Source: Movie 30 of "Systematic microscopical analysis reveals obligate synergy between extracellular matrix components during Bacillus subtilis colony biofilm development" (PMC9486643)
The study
The authors use time-lapse confocal imaging to follow colony biofilms of B. subtilis NCIB 3610 and mutants lacking extracellular matrix components, growing on MSgg agar at 30 °C, and measure how cells and biomass grow and move.

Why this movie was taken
It belongs to a set, one per strain, viewing the biofilm-air interface at a region next to and interior to the expanding monolayer of cell chains. This strain lacks epsH, part of the operon that makes the matrix exopolysaccharide. About 20% of the founding cells constitutively express GFP (bright in greyscale); the other 80% are unlabelled, so dark areas are not necessarily empty. Single panel; the colony interior is to the left and the exterior to the right. The printed clock runs from 12 h to 26 h 42 min after cells were deposited; frames are probably 18 min apart. Scale bar 100 µm.

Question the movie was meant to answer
How does the biomass in this region change over about 15 h, and does it move, and if so in what direction?

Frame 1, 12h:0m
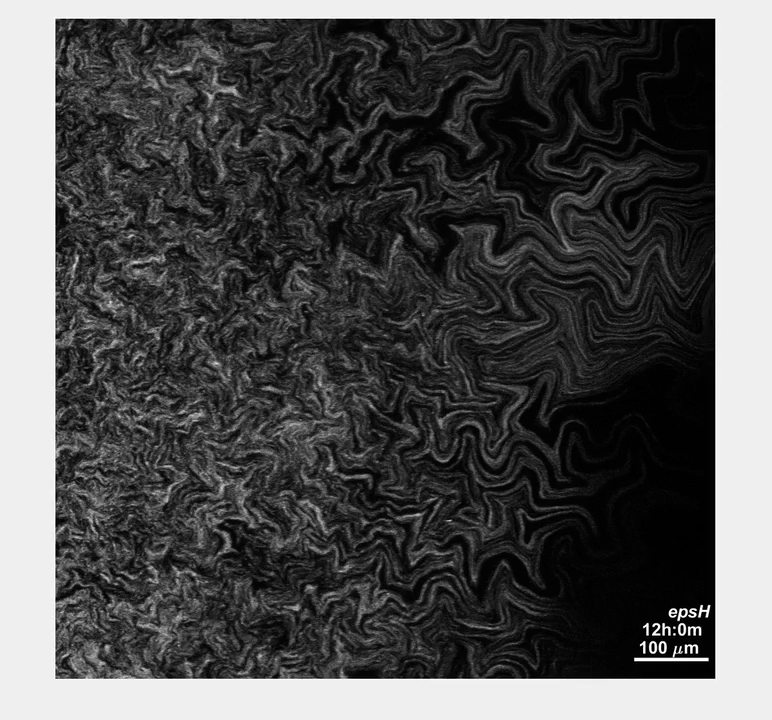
This colony is built by *B. subtilis* cells that divide without separating, so each lineage lengthens as an end-to-end chain. Every cell in a chain grows, but neighbours and friction with the agar resist its lengthening, so chains buckle and fold. Matrix-producing cells normally secrete exopolysaccharide, TasA fibres and the BslA surface coat. Without EpsH, this strain cannot make the exopolysaccharide, which normally acts as a glue between cells. In sliding colonies of another study, aligned, folding bundles of chains at the edge strictly required it: *eps* mutants made chains that did not align (PMC4403855). The experiment asks how biomass behind the edge builds up and moves without it.

At 12 h, chain growth, alignment and folding are already well advanced without exopolysaccharide, so it is not essential for them under these conditions. Toward the exterior, labelled chains run side by side in long, smooth loops and hairpins, as expected where descendants stay joined. Toward the interior, they are crumpled into short, tight folds and give more signal, probably because older biomass has been compressed longer and is stacked more deeply. The outermost dark region may hold unlabelled chains, biomass below the focal plane or bare agar. Direction of movement cannot be judged from one frame.

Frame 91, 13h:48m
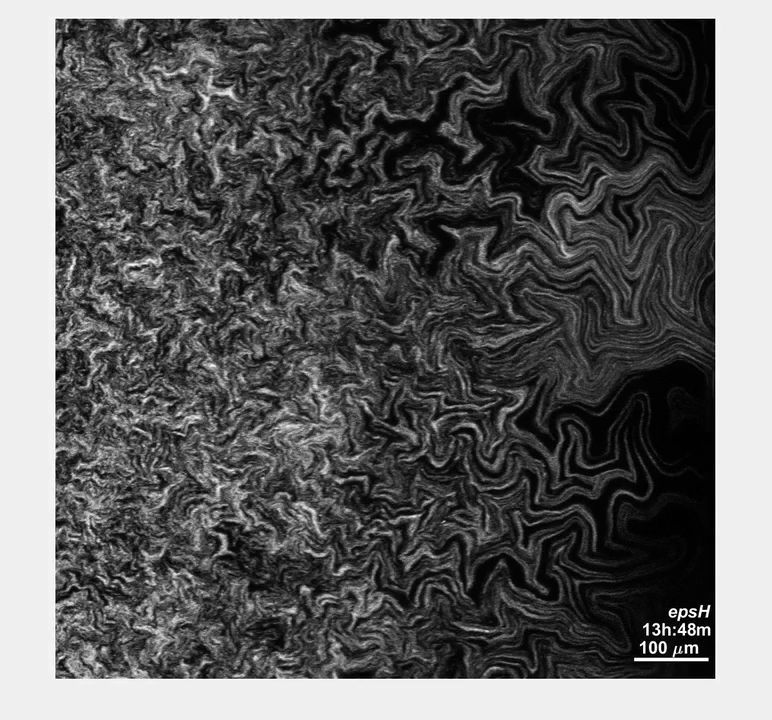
The youngest chains are lengthening, buckling and moving outward, while the deep interior stays nearly in place. Beside the broad labelled bundle, shallow outer loops have become taller, tighter hairpins, and folds in the bundle itself have deepened. Relative to the deep interior, chains in the outermost 150 µm or so typically move about 9 µm outward, and the fastest 25 µm or more, in 1 h 48 min. The middle zone moves about 2 µm the other way. This is what growing chains should do when they have space only on the outer side: they push outward at the margin and compress what lies behind. Folds in the middle also become finer, so compression there is still being stored as buckling. The whole field shifts a few micrometres together, which could be drift of the sample.

Interior folds, including the star-shaped one, keep their shapes, probably held by crowding and friction; any growth there may go into thickness, which this view cannot measure. Chains now show in much of the outer dark zone. Some were faintly present before, and the rest reflect outward spread, thickening into focus, or both. Spreading and folding both proceed without exopolysaccharide; how much it would add needs the wild type.

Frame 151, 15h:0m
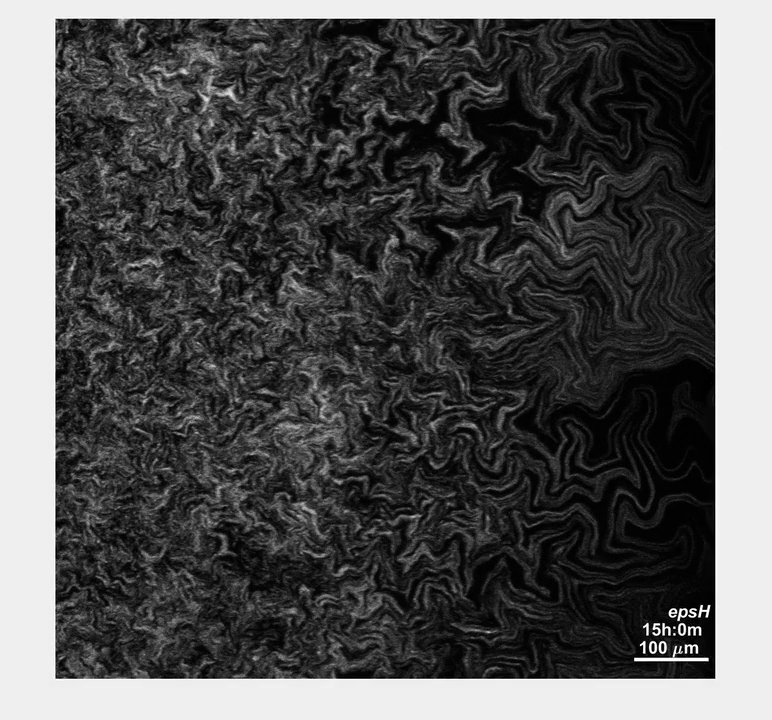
The outermost chains are still lengthening, buckling and creeping outward, and folds are also tightening behind them. Beyond the broad labelled bundle, a once-flat loop has kinked into narrower hairpins, and chains that were faint at 13 h 48 min now form distinct hooks and loops. They became clearer while the field as a whole dimmed, so flicker alone does not explain it; outer biomass is probably thickening or shifting into focus. Relative to the deep interior, the outermost chains move roughly 3 µm outward over 72 minutes, and a few about 10 µm, while the middle zone moves about 1 µm inward. Outward escape is therefore slowing while growth continues.

The middle zone holds its larger pattern but not its fine structure: the distance over which neighbouring chains keep their direction shortens from about 8 to 7 µm there, and from about 20 to 17 µm in the bundle. Chains probably absorb added length as smaller buckles when their ends cannot move. In the deep interior, the star-shaped fold keeps its shape and there is little relative movement. Stillness does not prove that interior growth has stopped: cells could be adding biomass vertically or beneath this layer.

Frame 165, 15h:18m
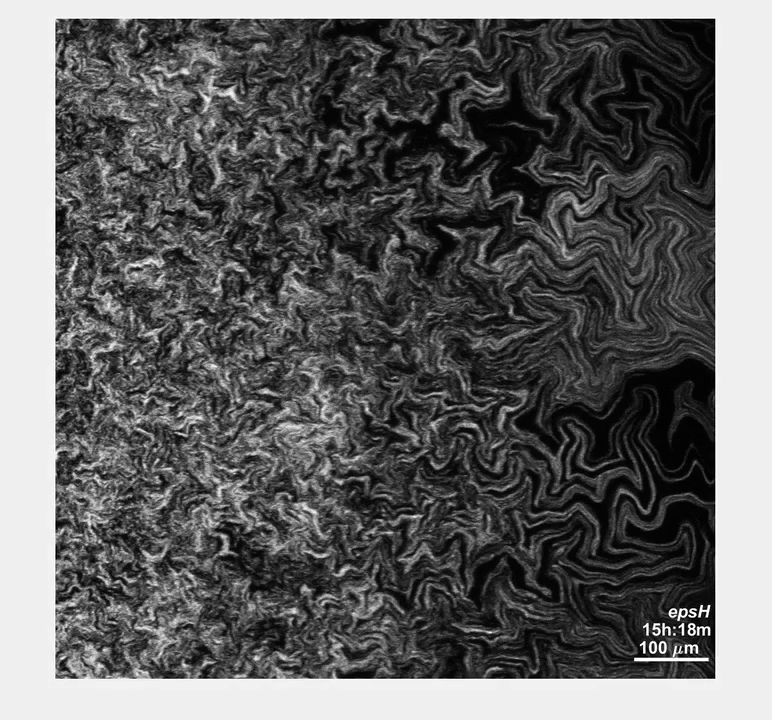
Most folded chains hold their arrangement over these 18 minutes, while the outermost ones continue a slow creep. Deep in the interior, individual U-shaped and hooked folds keep their shape and spacing, as does the star-shaped fold, to within a fraction of a micrometre. The whole field shifts about 1.7 µm outward as one piece, which looks like sample drift rather than tissue flow, because nothing deforms. Beyond that common shift, the outermost chains gain about half a micrometre outward, and the quickest about 1.5 µm, continuing the earlier spread at a lower speed. The whole field brightens, but with the same folds in the same places, so I would not read this as a burst of growth or GFP production; a shift in focus or detection is the simpler explanation.

The pattern constrains how growth is accommodated. If interior chains were elongating freely in the plane, even a few percent of added length would accumulate across hundreds of micrometres into an obvious outward displacement. Chains there are therefore growing slowly, storing length in fine buckles, or adding thickness. Friction and neighbouring chains, including unlabelled ones, probably hold the folds in place even without exopolysaccharide.

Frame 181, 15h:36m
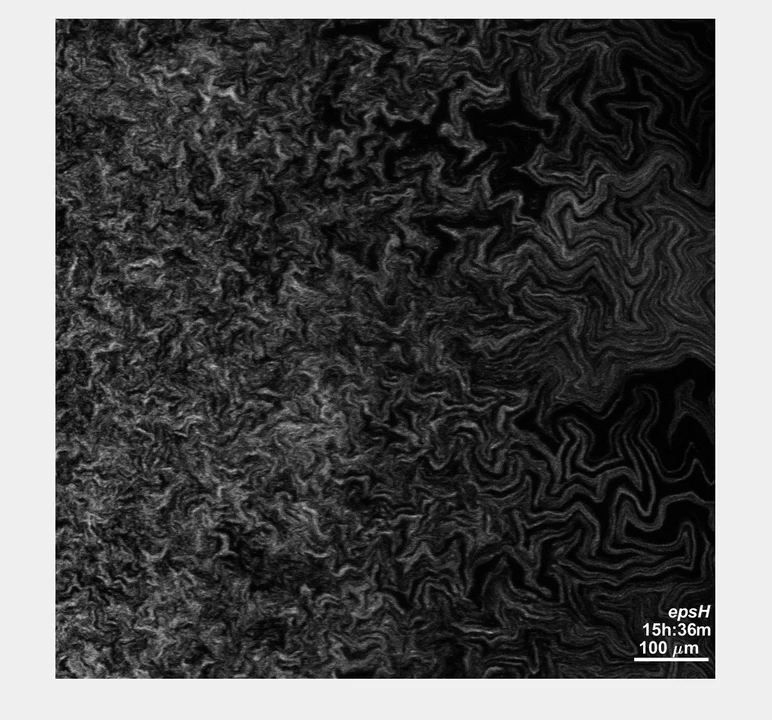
The chain network again nearly holds its arrangement, from the crumpled interior folds to the hairpins nearest the edge. Hooked and U-shaped interior folds keep both their shapes and their distances from one another, so neither bulk flow nor local stretching is evident there. Only the outermost chains still creep outward relative to them, by about a third of a micrometre and at most about a micrometre, so the spread seen over the preceding hours is continuing but fading.

The whole field dims, undoing the brightening of the previous interval. Cell death or loss of GFP is an unlikely cause: GFP is usually stable, and diluting it this much would take substantial growth within 18 minutes, which should disturb the folds. The drop also affects young outer chains and old interior biomass alike, despite their different growth histories. This supports the earlier view that these swings come from focus or detection.

Buckling is too slow to judge by eye over one 18-minute step, and slow thickening remains possible but untested here.

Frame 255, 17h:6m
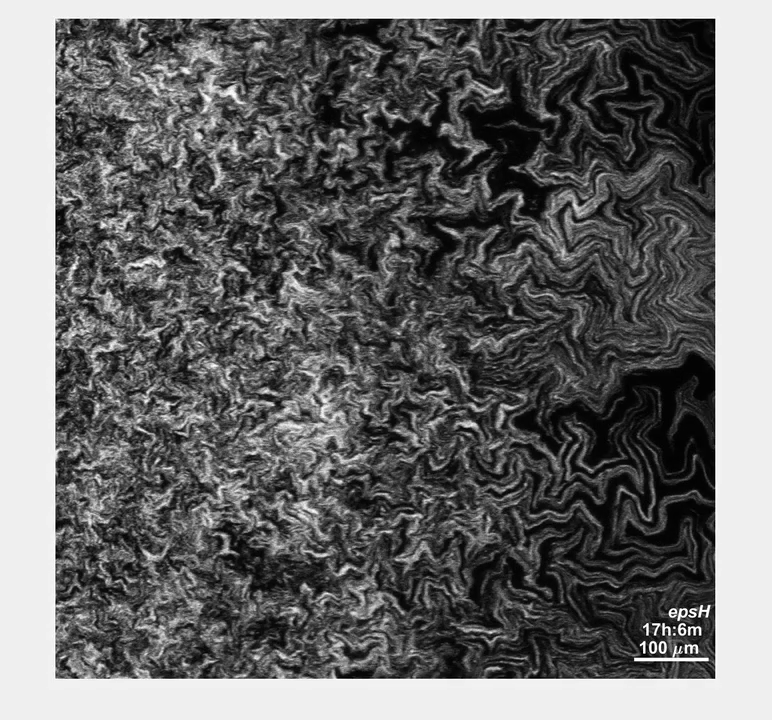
The outer chains have nearly stopped moving outward but are folding faster than before. Over these 90 minutes, hairpins nearest the edge sharpen into angular bends, the broad labelled bundle gains tighter pleats, and the distance over which neighbouring chains keep their direction falls from about 15 to 13 µm in the outer zone. Meanwhile the outermost chains gain only about half a micrometre outward relative to the interior, and the zone behind them moves about 1 µm inward. Chains that keep elongating with little room ahead should do exactly this, turning added length into secondary buckles rather than spread. The slower outward motion is therefore poor evidence for slower growth.

Farther in, the hooked and U-shaped folds keep their shapes and spacing, and the star-shaped fold keeps its arms, though these thin. Had the interior chains doubled their in-plane length, as actively growing cells might in roughly this time, the pattern should have been visibly remodelled. They are therefore probably growing slowly, or adding biomass vertically or in layers outside this view. The late brightening cannot distinguish these, because it arrives within a single 18-minute step after dimming, with the folds unchanged.

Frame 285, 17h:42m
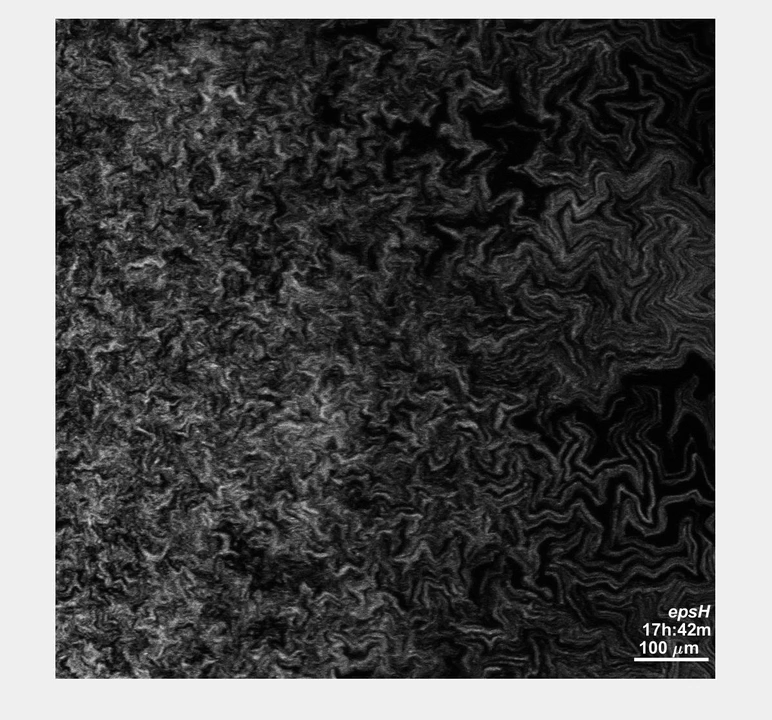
The outer chains are still crimping while their larger loops stay in place. Over these 36 minutes the narrow hairpins beside the broad labelled bundle keep their positions, but their straight limbs become slightly more kinked, and the distance over which neighbouring chains keep their direction shortens from about 13 to 12 µm in the outer zone. The interior folds barely change. Positions relative to the deep interior shift by less than half a micrometre, slightly inward if anything, so outward spread has effectively ended in this region. Growth that can no longer push outward is probably being stored as finer buckles.

Nutrient supply may also slow growth: cells at the air surface have oxygen, but their nutrients must diffuse up from the agar past the cells beneath. That is a guess, since neither thickness nor nutrients are measured here.

Most of the dimming comes in the last 18 minutes, in young and old biomass alike, without disturbing the folds. Acidification can also dim GFP, but the repeated reversals still favour focus or detection over a change in the cells.

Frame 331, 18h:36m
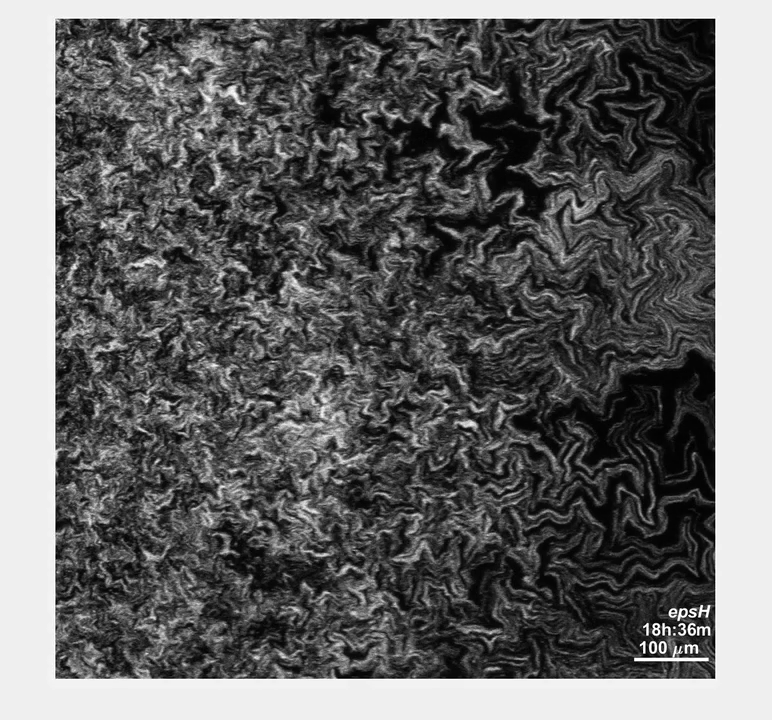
The outer chains keep crimping over these 54 minutes, within loops that no longer move outward. Smooth limbs of the hairpins beside the labelled bundle pick up extra bends, and the distance over which chains keep their direction falls from about 12 to 11 µm. The same chains can be followed as they kink, so this is folding rather than a different layer coming into view. In the middle zone, a smooth arch of chains has closed into a compact bright knot, bright enough by 18 h 18 min to stand out from its neighbours even as overall signal varies. It may have folded onto itself or buckled upward.

Labelled and unlabelled lineages do not visibly mix. The dark gaps stay bounded even as the chains beside them brighten. Joined, non-swimming cells would preserve such boundaries, whereas many free motile cells would probably blur them. Exopolysaccharide is evidently not needed to keep lineages apart here.

The signal dips, then rises over two steps. By 18 h 18 min the middle and outer biomass has brightened clearly, while the deepest interior lags. Detector gain alone should not do that; focus on an uneven or slowly rising surface fits better.

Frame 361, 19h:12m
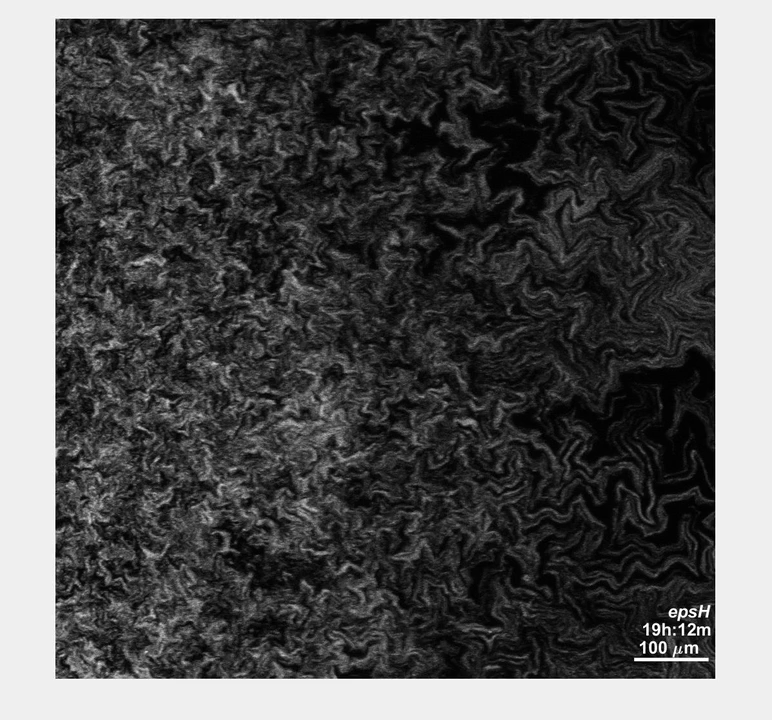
The outer chains keep adding small bends over these 36 minutes, although their loops stay in place. Limbs beside the labelled bundle grow more zigzag, and the distance over which neighbouring chains keep their direction shortens from about 11 to 10 µm. In the deep interior, the crescent-shaped fold and the shallow V-shaped fold beside it keep their outlines and separation. The field shifts about 2 µm sideways as one piece, mostly in a single step, which looks like sample movement rather than flow; after allowing for it, no zone moves more than about a third of a micrometre. Cells are therefore probably still elongating slowly, with the added length taken up locally.

The signal redistributes without the large folds moving. The deepest interior, which lagged earlier, brightens by 18 h 54 min; the whole field then dims, and the outer and middle biomass loses slightly more. This again points to focus rather than GFP production or loss. It does not show whether the colony is thickening, because a small change in focus on a sloping surface could shift the bright zone either way.

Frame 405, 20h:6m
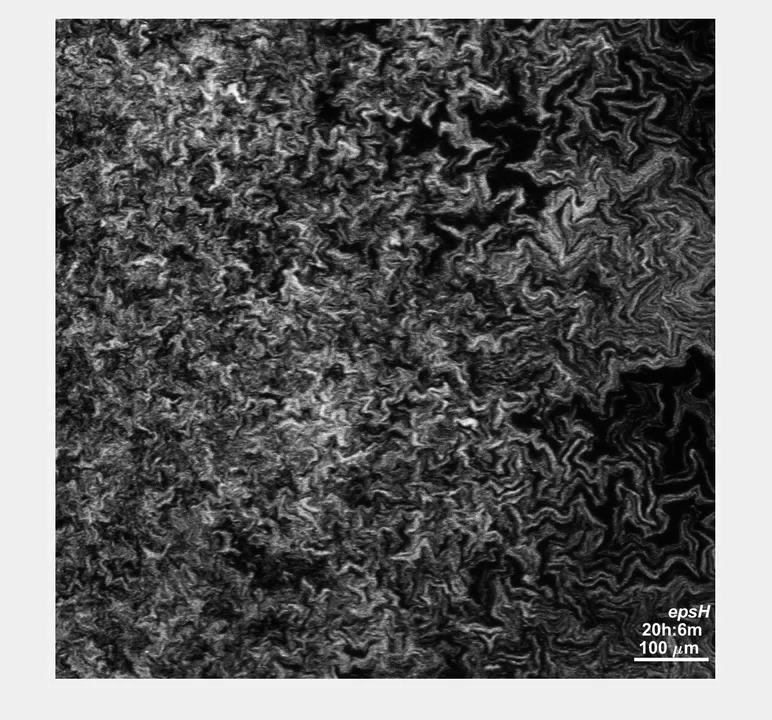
The outer chains continue to crimp over these 54 minutes while the larger pattern stays put. Limbs that were smooth hairpins earlier are now short zigzags, and the distance over which neighbouring chains keep their direction shortens from about 10 to 9 µm in the outer zone. The outer zone also moves about 0.6 µm toward the interior relative to the oldest biomass. Outer chains are therefore being packed against the crowded mass behind them, not escaping outward. The unlabelled gaps keep their general outlines, and the large interior folds hold position. Chains are probably still adding length slowly, and some of it may be going into thickness.

The signal fades until 19 h 48 min, then jumps within one 18-minute step. It roughly doubles in the middle and outer biomass and rises by about half in the deepest interior. Such a jump is too fast for new cells or GFP, so focus remains the likeliest cause. If so, the same folds persisting through these shifts suggests that a lineage's chains line up through the depth sampled, although a thick optical section could look the same.

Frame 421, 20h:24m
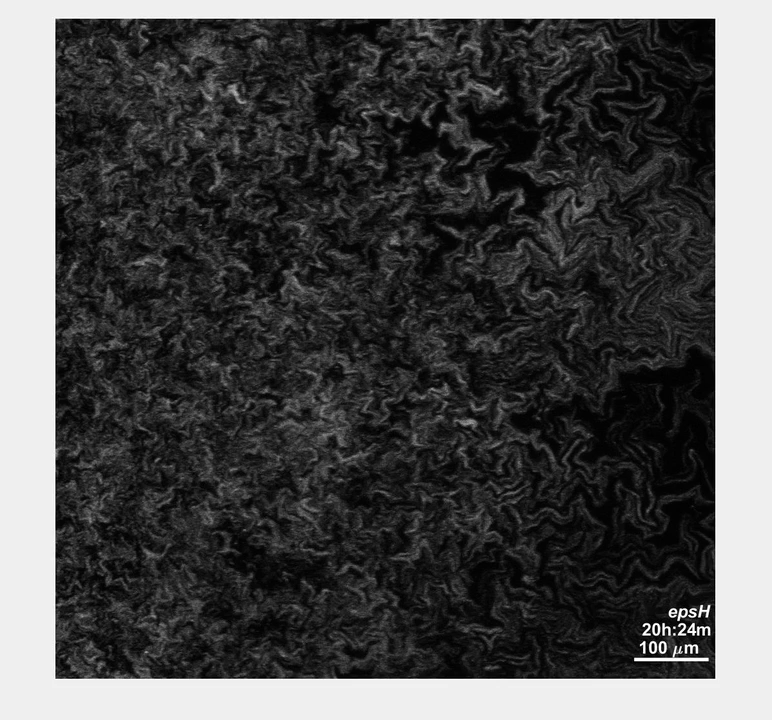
The folded chains hold their arrangement over these 18 minutes, too short a step to resolve the slow crimping. In the deep interior, the crescent-shaped fold and the V and hook left from the star-shaped fold keep their outlines and separation, and the outer zigzags still border the same unlabelled gaps. Zones move relative to one another by no more than about 0.2 µm, so nothing in this region is flowing toward the centre or the edge. The outer chains look marginally more kinked, but the loss of signal could by itself produce a change that small.

The signal falls sharply across young and old biomass alike, reversing the previous jump. Widespread lysis would probably have left the folds patchy or distorted, whereas they only grow fainter, so a focus or detection change is still more likely than a loss of cells or GFP. Whether the biomass is thickening remains untested.

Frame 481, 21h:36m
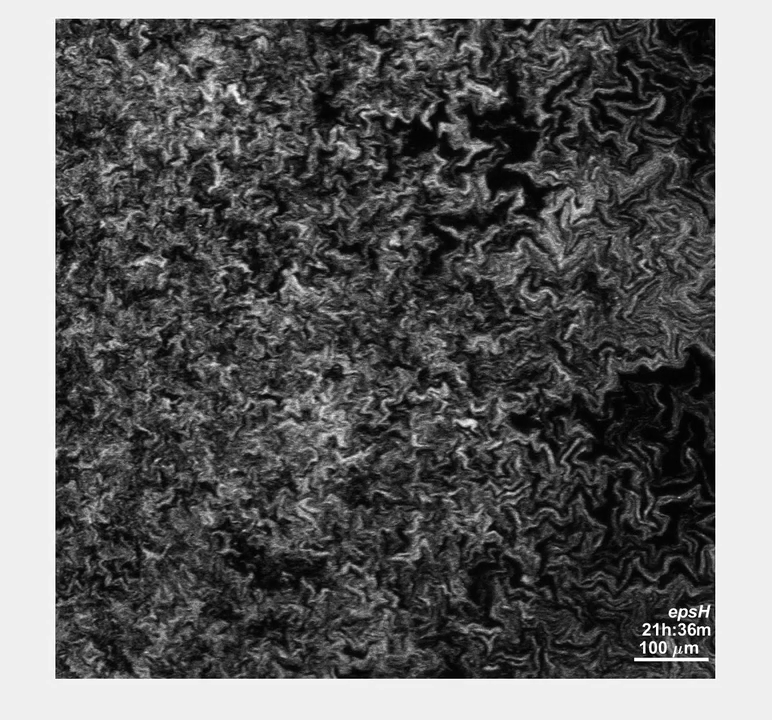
The outer chains are still folding more finely over these 72 minutes, but more slowly than a few hours ago. The distance over which neighbouring chains keep their direction falls from about 8 to 7.5 µm in the outer zone, and the labelled bundle's border with the dark gap breaks into small scallops. The outermost chains move about 1 µm inward relative to the deep interior, so added length is being packed into a nearly fixed space. In the deep interior, the crescent-shaped fold and the hooked remnant of the star-shaped fold stay in place. Chains buckled earlier are not visibly springing back, probably because neighbours, adhesion and friction hold them even without exopolysaccharide.

The signal stays low until 20 h 42 min, rises by 21 h, slips, then rises again by 21 h 36 min. The same large folds reappear at full contrast, which weakens lysis as the cause of the earlier fading: lost cells could not be replaced so quickly in identical positions. The uneven, reversible changes still favour focus or detection. If biomass is being added vertically, it probably rises with its neighbours, preserving the lineage pattern, but this view cannot show thickening.

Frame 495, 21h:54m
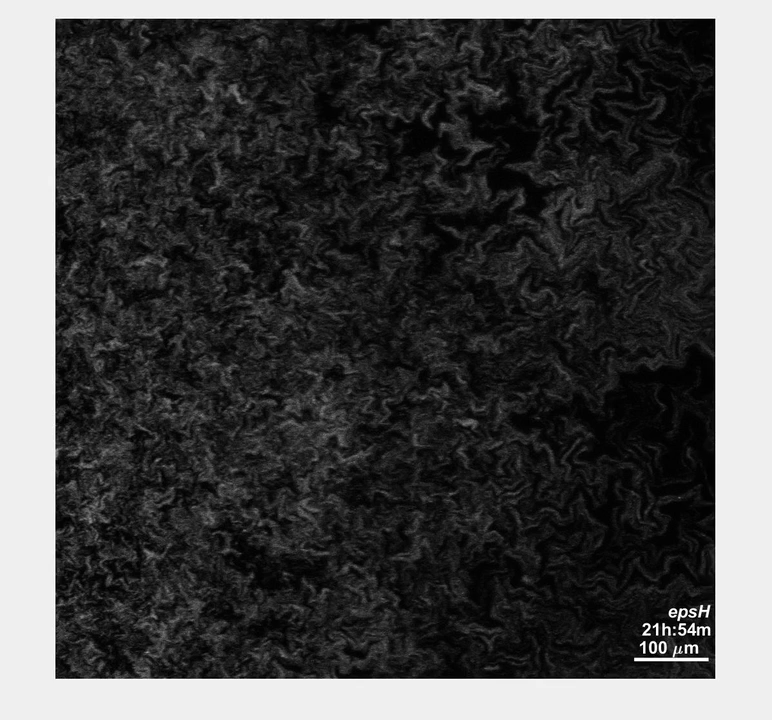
The folded chains hold their arrangement over these 18 minutes, with no resolvable flow toward the centre or the edge. The hooked remnant of the star-shaped fold and the crescent-shaped fold in the interior keep their outlines and separation, as do the outer zigzags and the unlabelled gaps. The field shifts about 1 µm as one piece, and the zones move by less than about 0.3 µm relative to one another. Continued fine crimping at the pace of the last hours would be hard to see over so short and dim a step.

The signal falls steeply, least in part of the deepest interior and more in the middle and outer biomass. A real metabolic change could be uneven like this: oxygen shortage, for example, hinders maturation of new GFP. But GFP already made would persist, so such a change should not dim the cells this fast. With every fold still in place, a focus or detection shift remains likelier than cell loss, and the dimming says little about growth.

